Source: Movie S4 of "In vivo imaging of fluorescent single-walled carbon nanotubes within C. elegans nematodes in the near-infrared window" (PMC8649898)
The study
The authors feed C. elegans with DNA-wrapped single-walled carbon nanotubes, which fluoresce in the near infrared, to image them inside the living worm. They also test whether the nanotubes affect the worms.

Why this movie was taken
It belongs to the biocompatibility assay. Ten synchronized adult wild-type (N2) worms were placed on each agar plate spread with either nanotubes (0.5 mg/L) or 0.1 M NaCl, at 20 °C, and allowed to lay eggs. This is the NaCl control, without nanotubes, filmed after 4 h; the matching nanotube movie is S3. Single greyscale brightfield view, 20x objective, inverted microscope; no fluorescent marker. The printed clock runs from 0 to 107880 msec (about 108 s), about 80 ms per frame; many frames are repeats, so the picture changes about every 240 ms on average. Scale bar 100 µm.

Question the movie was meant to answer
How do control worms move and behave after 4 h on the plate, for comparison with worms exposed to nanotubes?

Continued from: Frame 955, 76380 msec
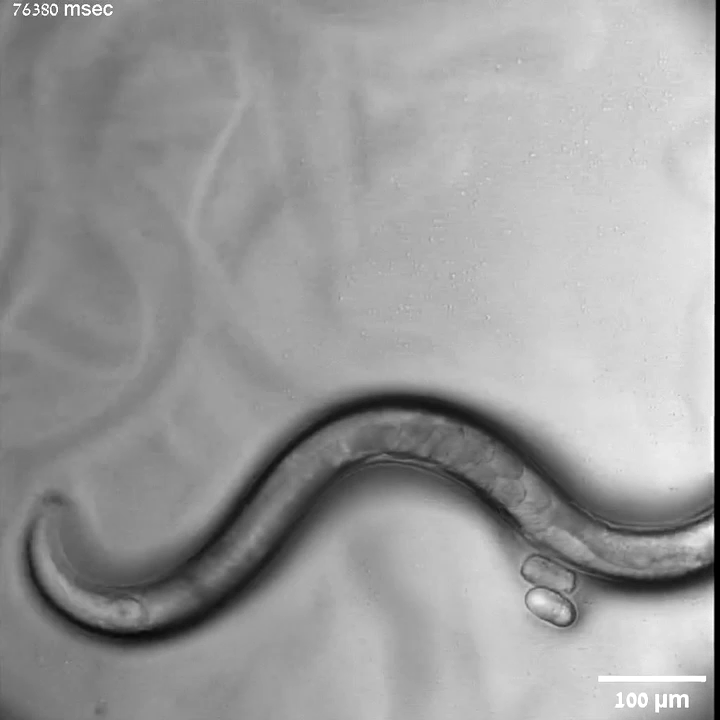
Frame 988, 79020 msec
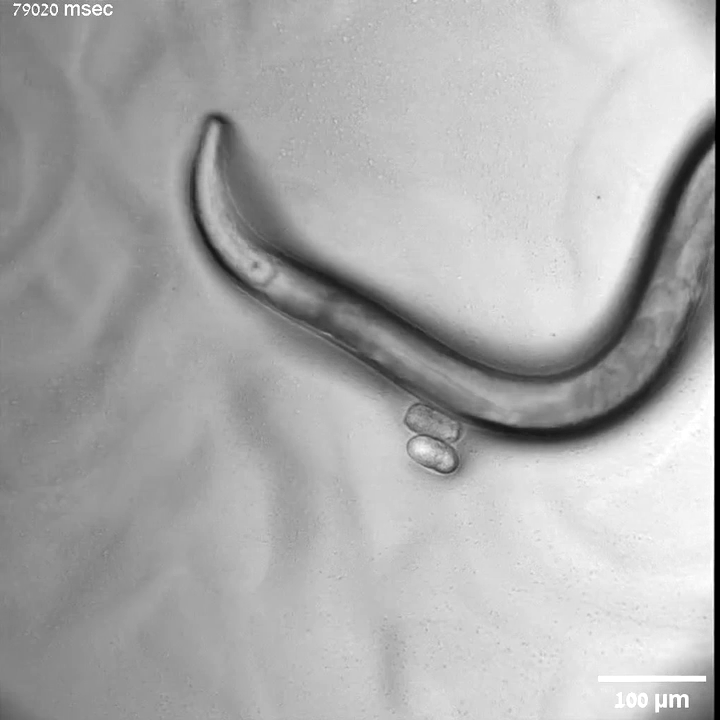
The worm ends its forward run and reverses abruptly in bursts, leaving both eggs behind. Measured against the eggs, its trunk hardly moves until 76.9 s while the curled head uncurls. It then withdraws about 130 µm by 77.3 s, nearly stalls from 77.6 to 78.1 s, and pulls back roughly another 150 µm by 78.5 s. These bursts, near 300 µm/s, are about as fast as the quickest parts of the earlier long retreat. AVA and A-type neurons probably took over; whether egg release, touch or stage vibration triggered this is unknown, since the plate also moved as the first burst began.

By 79.0 s the terminal bulb is about 35 µm farther headward and the head bends steeply away from the vulval side. Forward drive is probably returning as head motor neurons steer toward a new heading, though this bend is too shallow for an omega turn.

The eggs stay side by side on the agar as gut and gonad slide past. No third egg appears, so this bout may have ended; such clustered laying is normal in wild-type worms.

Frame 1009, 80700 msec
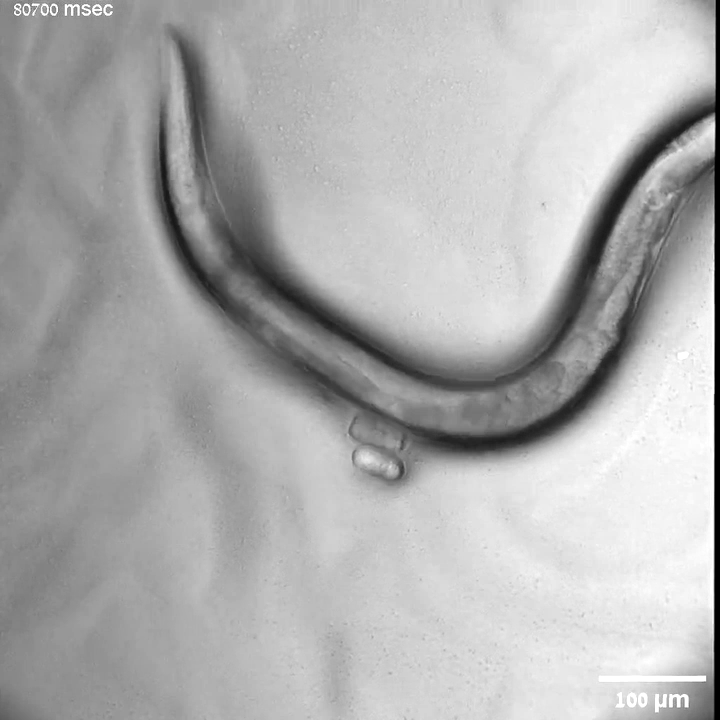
The worm confirms its return to forward drive, but the run fades within a second. Measured against the eggs, the midbody organs move headward about 60 µm by 79.5 s, near 120 µm/s, covering only about 10 µm in the next half second and then stopping. The terminal bulb goes farther, about 100 µm by 80.0 s, because the head also unbends.

While the trunk is stationary, the tip flicks toward the vulval side and partly back. This again fits head motor neurons such as RMD and SMD acting independently of the trunk, whose AVB and B-type drive has probably lapsed. In the last 0.24 s the tip and midbody slip some 15 µm tailward, perhaps the start of another reversal, though a focus change makes this tentative.

A bump on the egg side, probably the vulva, lies roughly 250 µm behind the eggs, consistent with the backing after laying. No third egg appears; compartments beside the bump probably include retained embryos.

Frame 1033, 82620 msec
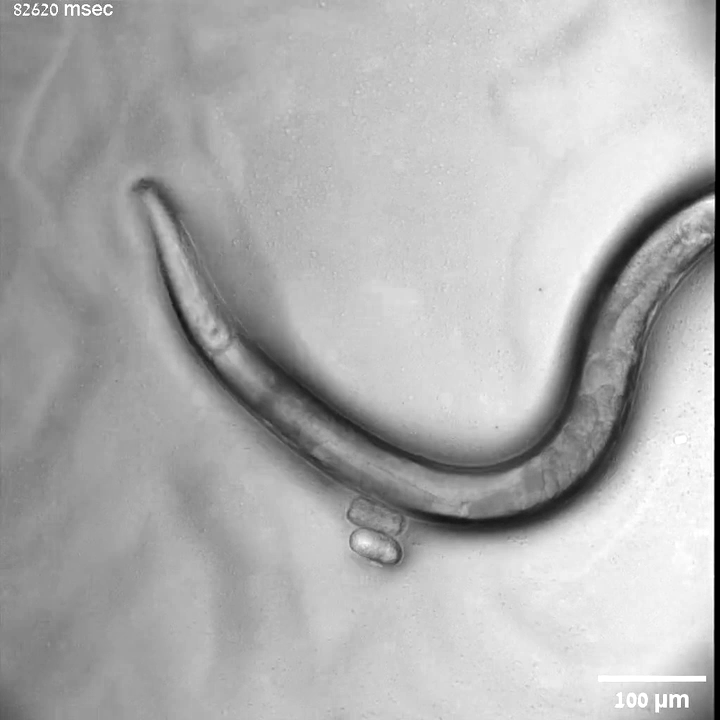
The worm does reverse, confirming the tentative slip at 80.7 s, but the reversal is a single short burst followed by a pause with an active head. With the plate's shift removed using the eggs, the terminal bulb and midbody compartments retreat about 50 to 60 µm by 80.94 s, near 200 µm/s or more. They then stay almost fixed for 1.7 s. AVA and A-type drive probably switched on briefly and lapsed before forward drive replaced it.

During the pause the tip swings toward the vulval side, hooks most strongly at 81.9 s, returns by 82.4 s, and begins a smaller swing the same way. The hook opposes the neck's existing bend, yet it does not spread behind the bulb. This again fits RMD and SMD neurons bending the head independently of the trunk, probably sampling the surroundings before the next move.

No third egg appears, although rounded compartments, probably including embryos, remain inside; the laying bout has stayed at two.

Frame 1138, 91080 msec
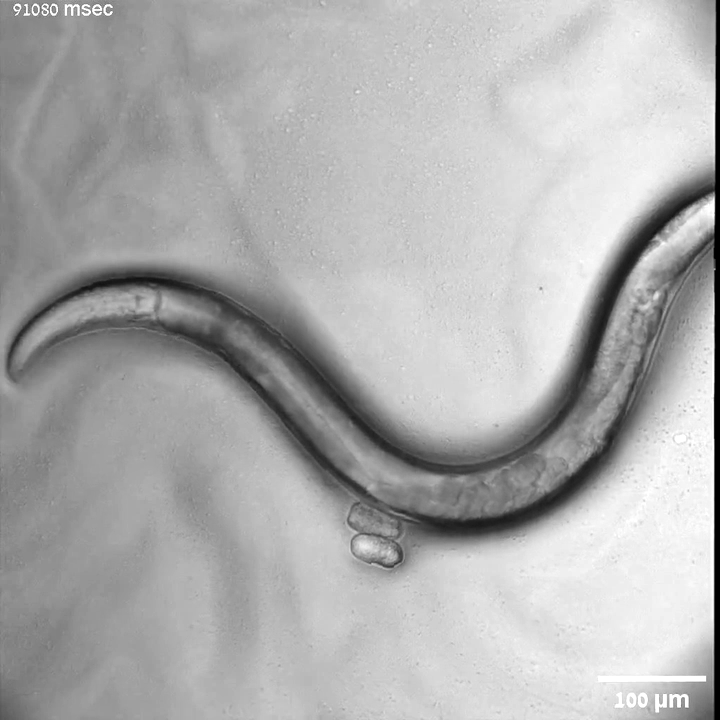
The worm backs up once more, then crawls forward on a new heading. Measured against the eggs, the terminal bulb is still in place at 84.1 s, so the pause probably continued. It retreats nearly 90 µm by 85.5 s, probably through another brief spell of AVA and A-type drive, then creeps about 10 µm headward by 86.7 s.

Through these steps the head hooks away from the vulval side, straightens, then hooks the same way again. By 88.1 s it has swung to the vulval side, and by 89.6 s that bend includes the bulb, while the bulb advances at roughly 40 to 45 µm/s, slowing to about 20 µm/s. Unlike the hook at 81.9 s, which stayed in the head, this bend spreads backward, probably because returning AVB and B-type drive couples the trunk to the head. The bend is probably ventral but too shallow for an omega turn.

Midbody organs move headward through a nearly fixed rear curve, and no third egg appears.

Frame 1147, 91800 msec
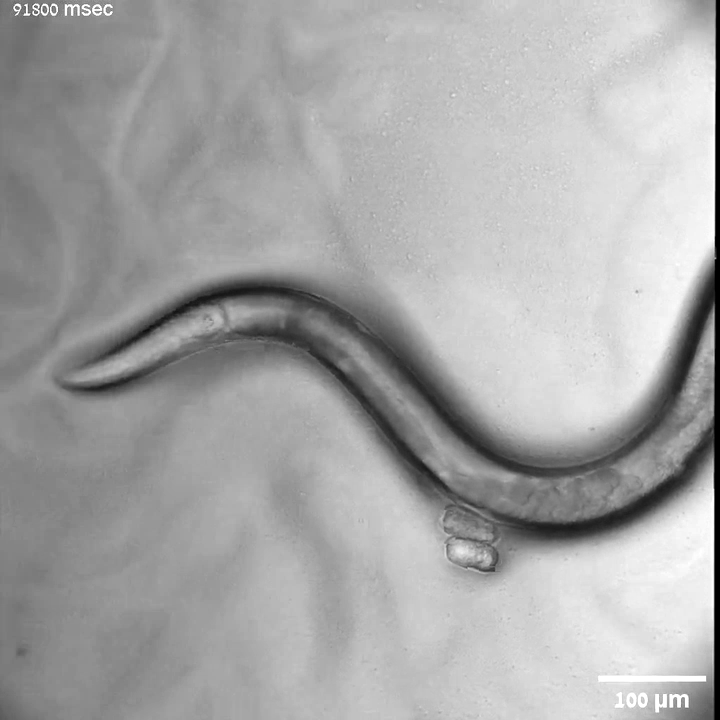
The worm advances a little farther, then slows almost to a stop while its head begins the next half-cycle of the wave. Measured against the eggs, because the plate or stage causes most of the displacement, the terminal bulb advances about 25 to 30 µm in 0.7 s and the midbody compartments about 20 to 25 µm. Most of that comes in the first quarter-second; by 91.8 s the trunk hardly moves. Forward drive, probably AVB and B-type, therefore gives a brief push and then fades.

The tip first hooks farther toward the vulval side by 91.3 s. It then swings back, nearly straightens by 91.6 s and curves slightly the other way by 91.8 s. The neck bend stays nearly fixed on the agar, so it now lies slightly farther behind the tip as tissue threads through it. Head motor neurons such as SMD and RMD probably switched muscle sides; whether this becomes a propagating bend or just a foraging swing is not yet clear.

No third egg appears.

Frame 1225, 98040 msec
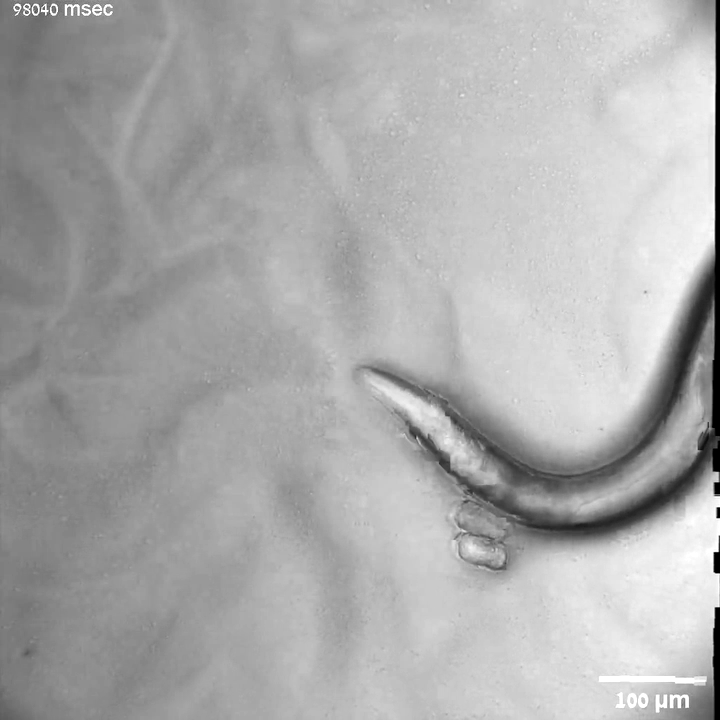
The worm abandons its forward run and backs up, creeps briefly ahead, then reverses again. Measured against the eggs, the terminal bulb withdraws about 120 µm by 92.8 s, then slows, for a retreat of roughly 230 µm by 94.9 s. The trunk backs through an almost fixed bend, as expected when AVA and A-type neurons drive a tail-to-head wave. The half-cycle starting at 91.8 s therefore never became a forward-travelling wave.

The head curls away from the vulval side as backing slows and hooks hardest at 94.9 s, so head bending is not fully suppressed during this reversal. It then opens while the bulb recovers about 40 µm by 95.9 s and pauses until 97.1 s; forward drive probably returned only briefly.

By 98.0 s the tip has pulled back about 110 µm and the head has swung toward the vulval side. Compression hides the bulb, so this second retreat is only approximate. No third egg appears, but the vulva has probably left view.

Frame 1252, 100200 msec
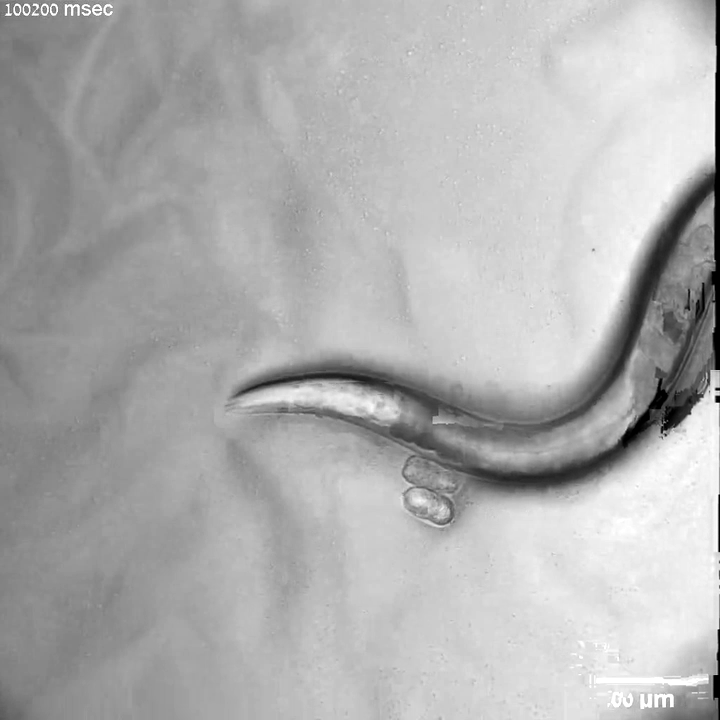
The worm ends its retreat and creeps forward again, building a new bend toward the vulval side from the head backward. Measured against the eggs, since the plate shifts too, the tip advances only about 50 µm along the body's path after 98.3 s. It gains roughly half by 99.2 s, pauses for about half a second, then advances again. AVB and B-type drive has probably returned weakly, in steps; compression makes the bulb less reliable.

The tip hooks away from the vulval side at 98.3 s, then the head swings about 35° to that side by 98.8 s. The tip reverses its curl by 99.7 s and returns by 100.2 s, while the broader bend persists through the pharynx. Rapid RMD- and SMD-driven swings therefore probably ride on a slower bend that may become the next travelling wave.

The trunk curve stays nearly fixed on the agar. No third egg is visible, though the vulval region cannot be judged reliably.

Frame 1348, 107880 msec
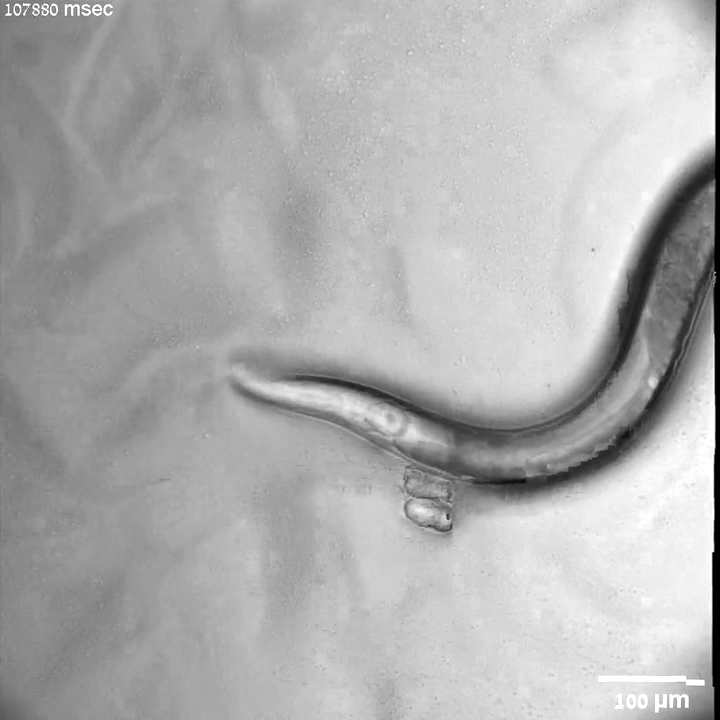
The worm builds the new bend into a full forward wave, then loses nearly all the ground it gained in a fast reversal. The tip hooks strongly toward the vulval side at 101.4 s. Relative to the eggs, the terminal bulb then advances about 200 µm by 105.2 s, at 25 to 35 µm/s at first and about 70 µm/s at the end. The bend's crest stays fixed on the agar while pharynx and neck pass through it, so the slower bend did propagate. The head meanwhile starts the opposite half-cycle, consistent with AVB and B-type drive.

Between 106.7 and 107.9 s the bulb withdraws about 190 µm, near 160 µm/s or faster, probably through AVA and A-type neurons. The tip curls away from the vulval side.

No third egg is visible. Over 108 s this control crawled both ways, steered and laid two eggs without obvious motor impairment. It is a useful baseline, but one animal on a moving plate cannot define normal rates.

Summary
The worm's body-wall muscles bend a pressurised body, and travelling waves of bending carry it forward or backward. AVB and B-type neurons probably drive forward crawling, AVA and A-type neurons reversals, and head motor neurons such as SMD and RMD steering. These assignments come from other work.

The worm opens in a smooth S-shape (0 s), then alternates forward crawling, reversals and new headings. It backs up in two steps between about 7 and 11 s and again, briefly, at 21 to 22 s. Between about 22 and 31 s its trunk threads through nearly fixed bends while the head swings faster. It backs up in three bouts between 33.5 and 41.8 s, in three more bursts between 50 and 56.5 s, and about 700 µm in one retreat from 63.7 to 66.5 s. A forward run of 130 to 150 µm/s from about 70 s precedes two eggs, which appear between 75.7 and 75.9 s as the worm slows, confirming a reproductive hermaphrodite. The worm then reverses in bursts near 300 µm/s (76.9 to 78.5 s). For the rest of the movie it alternates short runs, pauses and reversals near the eggs, ending with a fast reversal by 107.9 s. No complete omega turn is seen.

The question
Partly answered. This control worm crawls both ways, pauses, steers and lays eggs without obvious motor impairment. Its bends are smooth at 0, 82.6 and 107.9 s. Steering shows in the new bends near 31 and 100 s; long backing shows at 56.5 s, and the eggs beside the body from 75.9 s onward. Forward speed ranges from almost nothing to about 150 µm/s, and the fastest reversals reach about 300 µm/s.

The movie cannot give normal rates: it follows one worm for 108 s on a moving plate, often with the tail out of view, and compression obscures some frames. Pharyngeal pumping cannot be resolved. The effect of nanotubes requires comparison with S3 and more animals.

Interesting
1. The worm runs fast, slows as the eggs come out, then reverses sharply about a second later. In other work, HSN speeds crawling around laying (PMC10081309), and locomotion slows about a second before egg release, probably through VC acetylcholine, and recovers right after (PMC5142809). Here a reversal follows instead, perhaps a response to egg release, touch or vibration, since the plate moved as it began. The order is clear; the cause is not. Test: image HSN, VC and AVA calcium through many laying events, on a still stage, in wild-type and HSN-ablated worms.

2. Backing often comes as short bursts separated by pauses or slow forward creeping (33 to 42, 50 to 57 and 77 to 79 s). Reversal drive may be switched on repeatedly, or an A-type rhythm may be gated by AVA; A-type neurons are local oscillators for backing in other work (PMC5780044). Confidence in the bursts is high, in the mechanism low. The rate does not clearly change after laying: about ten reversals in the first 76 s and six or seven in the last 32 s. Test: image AVA and A-type calcium during such bouts.

3. The head hooks while the trunk is nearly still (80.9 to 82.6 s), and once as a reversal slows (94.9 s). Head motor circuits may act independently of the trunk and escape reversal-linked suppression. Confidence is high for the first, moderate for the second. Test: combine RMD/SMD calcium imaging with posture tracking, comparing wild type with tyramine-deficient *tdc-1* mutants.

